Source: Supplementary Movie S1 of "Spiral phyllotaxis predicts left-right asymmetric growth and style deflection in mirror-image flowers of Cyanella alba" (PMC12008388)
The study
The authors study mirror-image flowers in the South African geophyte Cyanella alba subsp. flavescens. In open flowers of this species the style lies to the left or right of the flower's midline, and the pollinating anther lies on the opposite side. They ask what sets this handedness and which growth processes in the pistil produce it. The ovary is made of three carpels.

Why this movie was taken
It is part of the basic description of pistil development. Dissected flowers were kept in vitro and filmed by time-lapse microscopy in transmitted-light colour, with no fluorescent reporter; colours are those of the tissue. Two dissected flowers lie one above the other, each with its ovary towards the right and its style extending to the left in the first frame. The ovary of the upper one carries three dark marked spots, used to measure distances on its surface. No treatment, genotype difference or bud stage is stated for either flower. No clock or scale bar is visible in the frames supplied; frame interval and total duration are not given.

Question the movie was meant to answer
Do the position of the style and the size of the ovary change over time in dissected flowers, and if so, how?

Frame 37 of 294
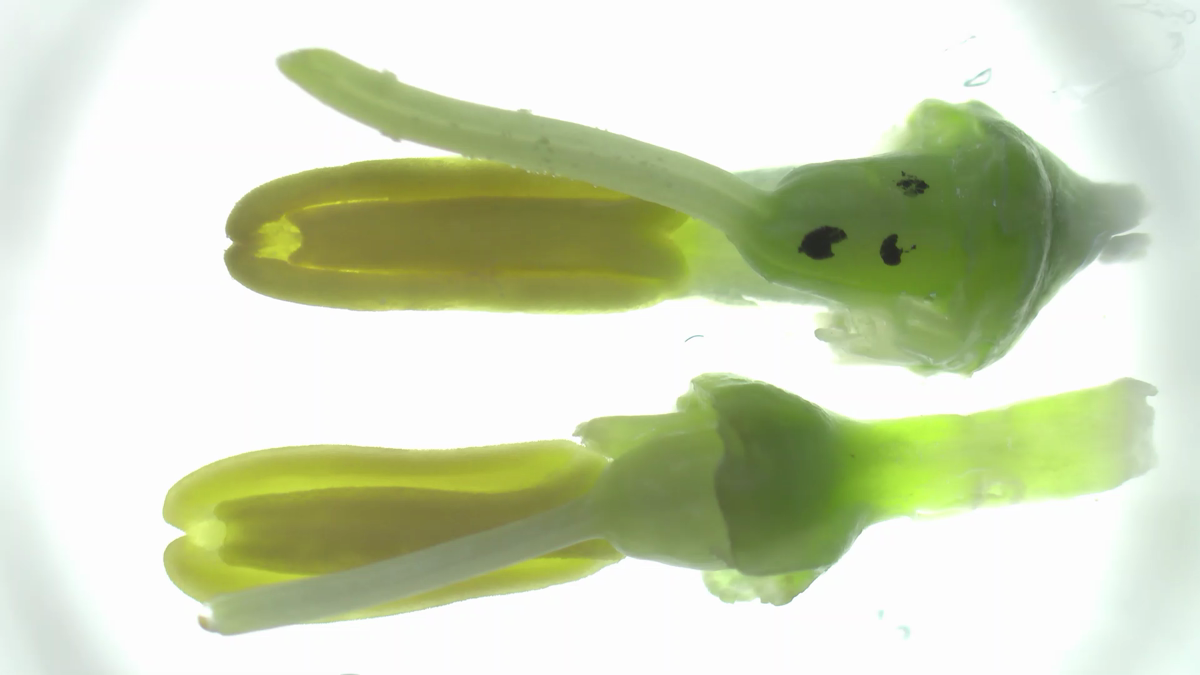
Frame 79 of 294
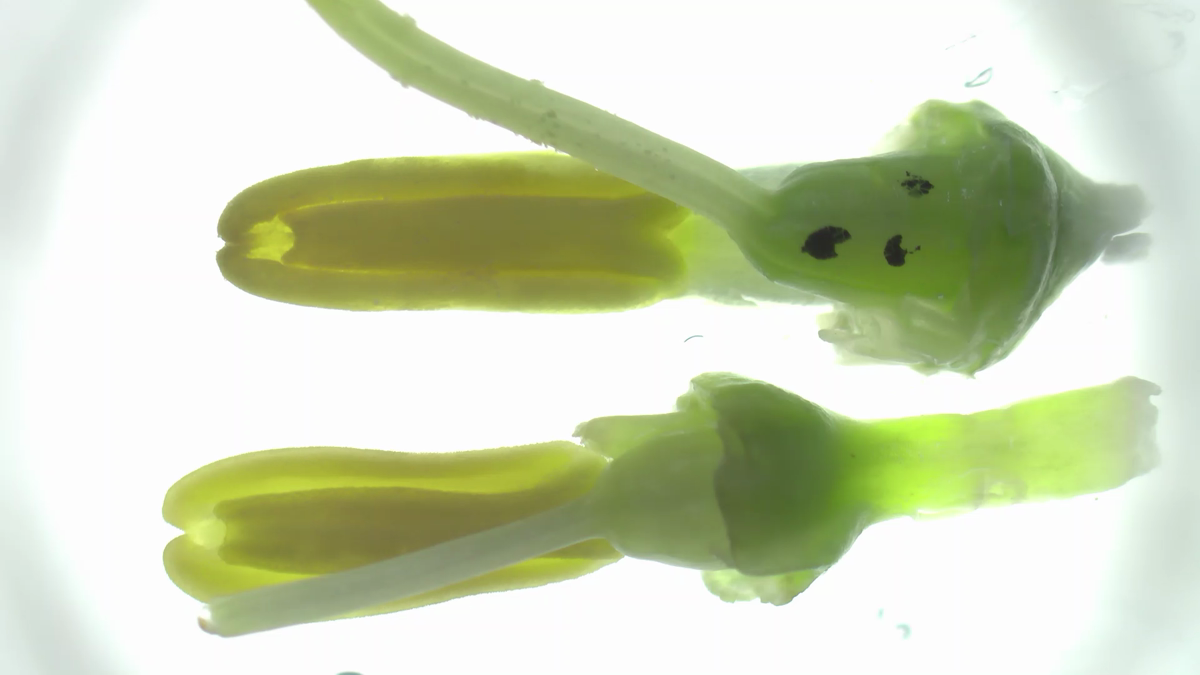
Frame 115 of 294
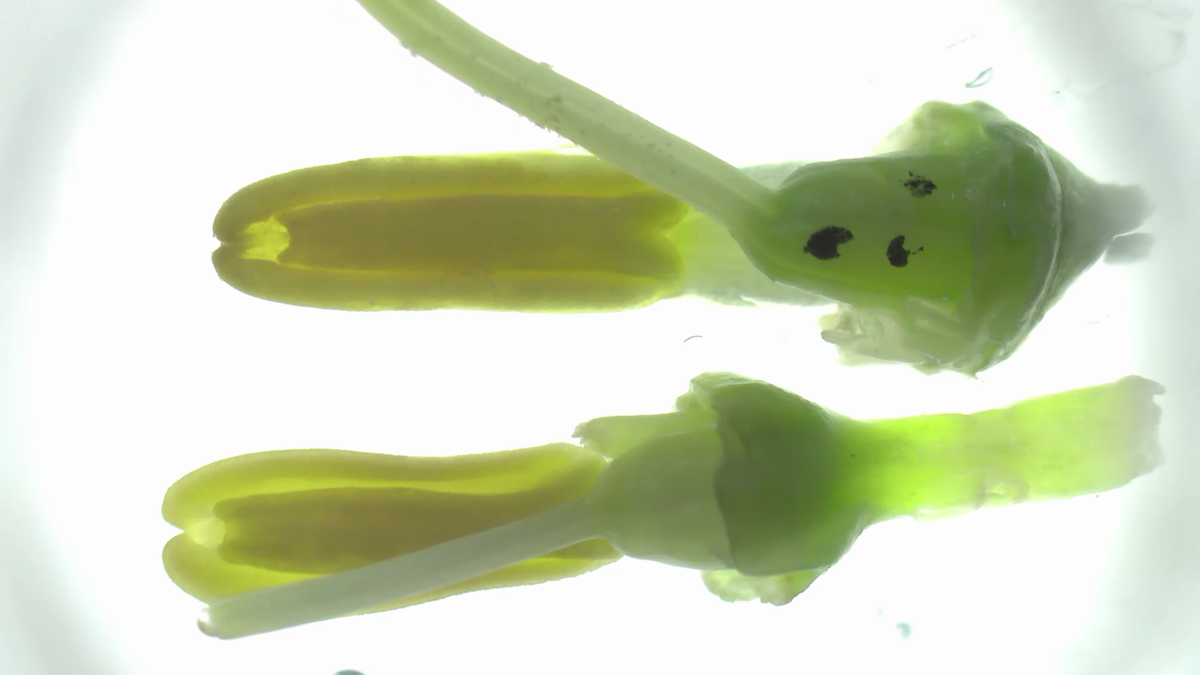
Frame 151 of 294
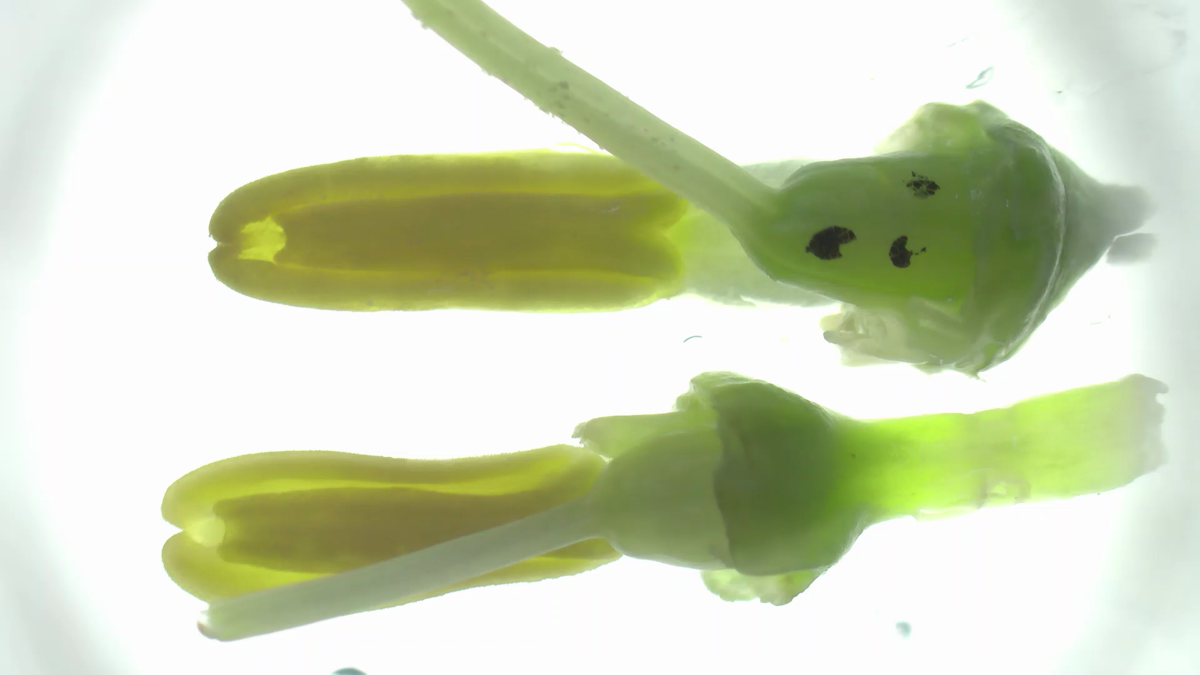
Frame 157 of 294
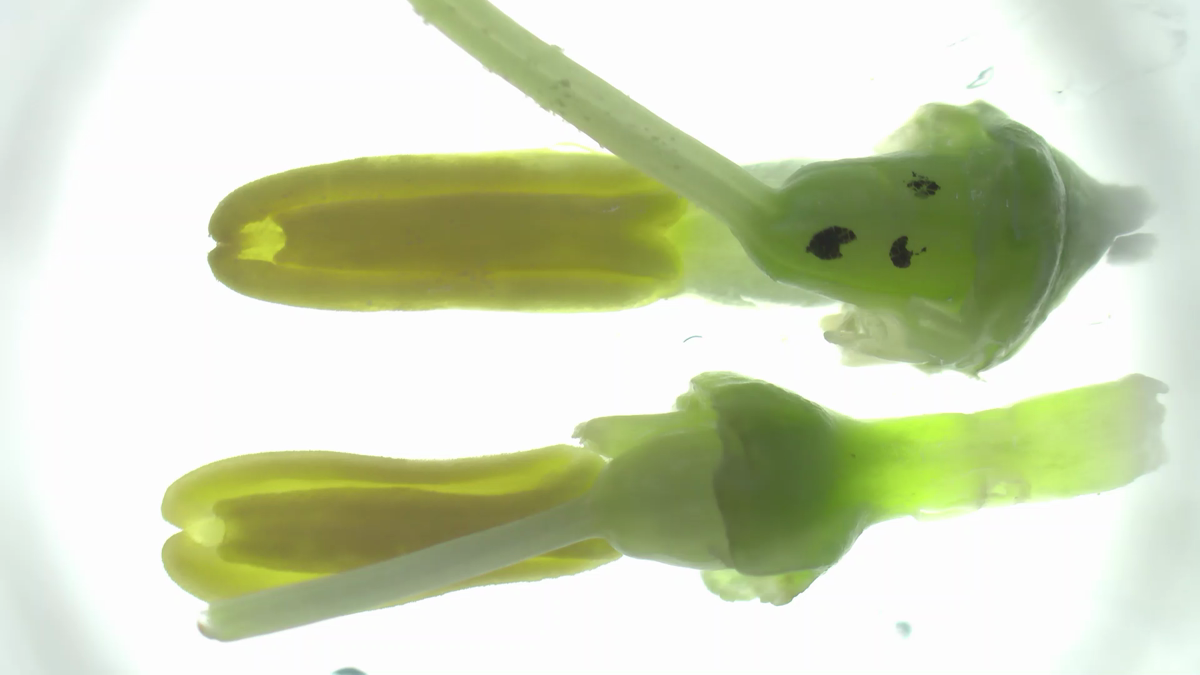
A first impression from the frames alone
Outward curvature appears first in the distal style and later near its base, through an S-shaped stage. Seen: around frames 25-66 the distal part curves outward while the proximal part is still bowed the other way. The proximal part then straightens by about frames 115-151, and from frame 187 the stretch nearest the ovary curves outward. The shaft therefore reverses curvature near its base rather than simply pivoting. Inference: the growth difference may move from tip to base, as with a basipetal signal such as auxin. Alternatively, each stretch may straighten and bend on its own schedule. The tip leaves the field and the basal curve appears across a disturbance, so the travelling-zone reading is tentative.

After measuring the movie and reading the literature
Style unbends along its shaft, not tip-first
In one of two filmed mirror-image flowers the style starts S-shaped with its tip curl already present, and the rest of its shaft slowly unbends and then bows slightly the other way along most of its length at once, supplying roughly a third to a half of the visible swing.

The first reader saw the style curve outward first at its tip and later near its base, and wondered about a signal moving towards the ovary. The reversal near the base is real in one of the two flowers. The tip-first order is not.

What speaks against the finding comes first. The S-shape is present in frame 1. The distal curl measures 12.7 degrees at frame 5 and again at frame 65, so it is largely pre-formed, the outcome the reader named as a refutation. A finer measure finds about 2 degrees of early distal change. Half-times from tip to base, frames 32, 68, 42, 66 and 67, are not in order. The second flower starts nearly straight and hardly moves, so the count is 1 of 2.

What stands is the proximal change. Between s=10 and 160 px the bend runs from -15 degrees, through zero at about frames 107-113, to +3.5 before the disturbance and +11 at the end. The upper edge, traced separately, shows the zones changing in parallel. At frames 186-187 the scene is disturbed and the ovary spots suggest a roll; that step is not counted as bending.

Up to frame 185 the style at s=42 turns 29.5 degrees relative to the ovary and 16.3 near its base. Depending on the reference and on where the base is taken, 34-54% of the swing is bending within the style. Spots along the style also move apart by about 11%, which may be growth or movement out of the plane. Cause is untested: slow recovery from the bud remains possible, though motion starts slowly. No auxin was measured.

The source paper calls the movement hinge-like and judges any style contribution small because open styles measure 175-176 degrees. A reviewer had noted that the video shows curvature changing, and stills show curved mid-stage styles. Final straightness is a weak test, since a similar measure here goes from -9 degrees to about 0 by frame 149. Passion fruit styles also lose an S-shape while moving. What is new is a time course, its parallel order and a rough share, in one flower. Marking both flanks of whole styles in several pistils, seen from two sides, would test it.

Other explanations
1. Zone travelling from tip to base, e.g. basipetal auxin (about 8%). For: the small distal change is over by about frame 100 while basal change goes on. Against: distal curve pre-exists; half-times not ordered; no auxin data.
2. Slow recovery from confinement in the bud or contact with the anther (about 17% as main cause). For: the style lies over the anther at frame 1 and unbends. Against: motion is slow at frames 5-23 (0.3 deg base, 1.6 deg bending) and fastest at 23-59, unlike instant recoil; it passes straight. Not excluded, as slow recovery was not tested.
3. Hinge plus projection change (about 8%). For: roll at 186-187; apparent lengthening of about 11% could be out-of-plane movement. Against: proximal curvature changes sign before the disturbance while the distal does not; style surface roll stays at about -3 to -8 deg apart from one failed reading at frame 23.
4. Trace artefact (about 2%). Against: two edge methods agree; single-frame failures at 71-77 and in a check were identified.

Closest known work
Nearest opened: PMC12008388 (source). Same movie; a reviewer already noted the changing style curvature and stills show a bowed mid-stage style. Left as new: the time course, the parallel rather than tip-first order, the pre-formed tip curl and the bending share, in one flower.
PMC12574184 (passion fruit, passages opened): an S-shaped style loses its S while moving after flowering. Same: S to straight. Differs: species, its link to lignin and ABA/JA, and 'top to bottom' meaning displacement in space.
Abstracts only: PMC3995075 (gravitropism with curvature sensing), PMC7586739 (leaf hook that curves near the tip and straightens further back); enantiostyly papers PMC12918842, PMC12933676, PMC10809052, PMC13595285, with no curvature kinetics in the abstracts.

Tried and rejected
First midline trace failed from frame 179 (fixed). First landmark tracker drifted to a bump (replaced). The distal step in a check (12 to 5.6 deg) came from outlier rejection at a surface bump (re-measured). Lower flower as a still control: middle and proximal segments of its edge are mixed with the anther, so only its free distal edge and the pictures in a check are used. The frame 23 roll of -33 deg is an edge failure. An earlier claim of 'at least 45%' bending was dropped: other base positions give 34-54%. The 185-191 step and s>170 were left out. Base share after the disturbance is lower (0.42, frames 191-293) but comes from a changed view.

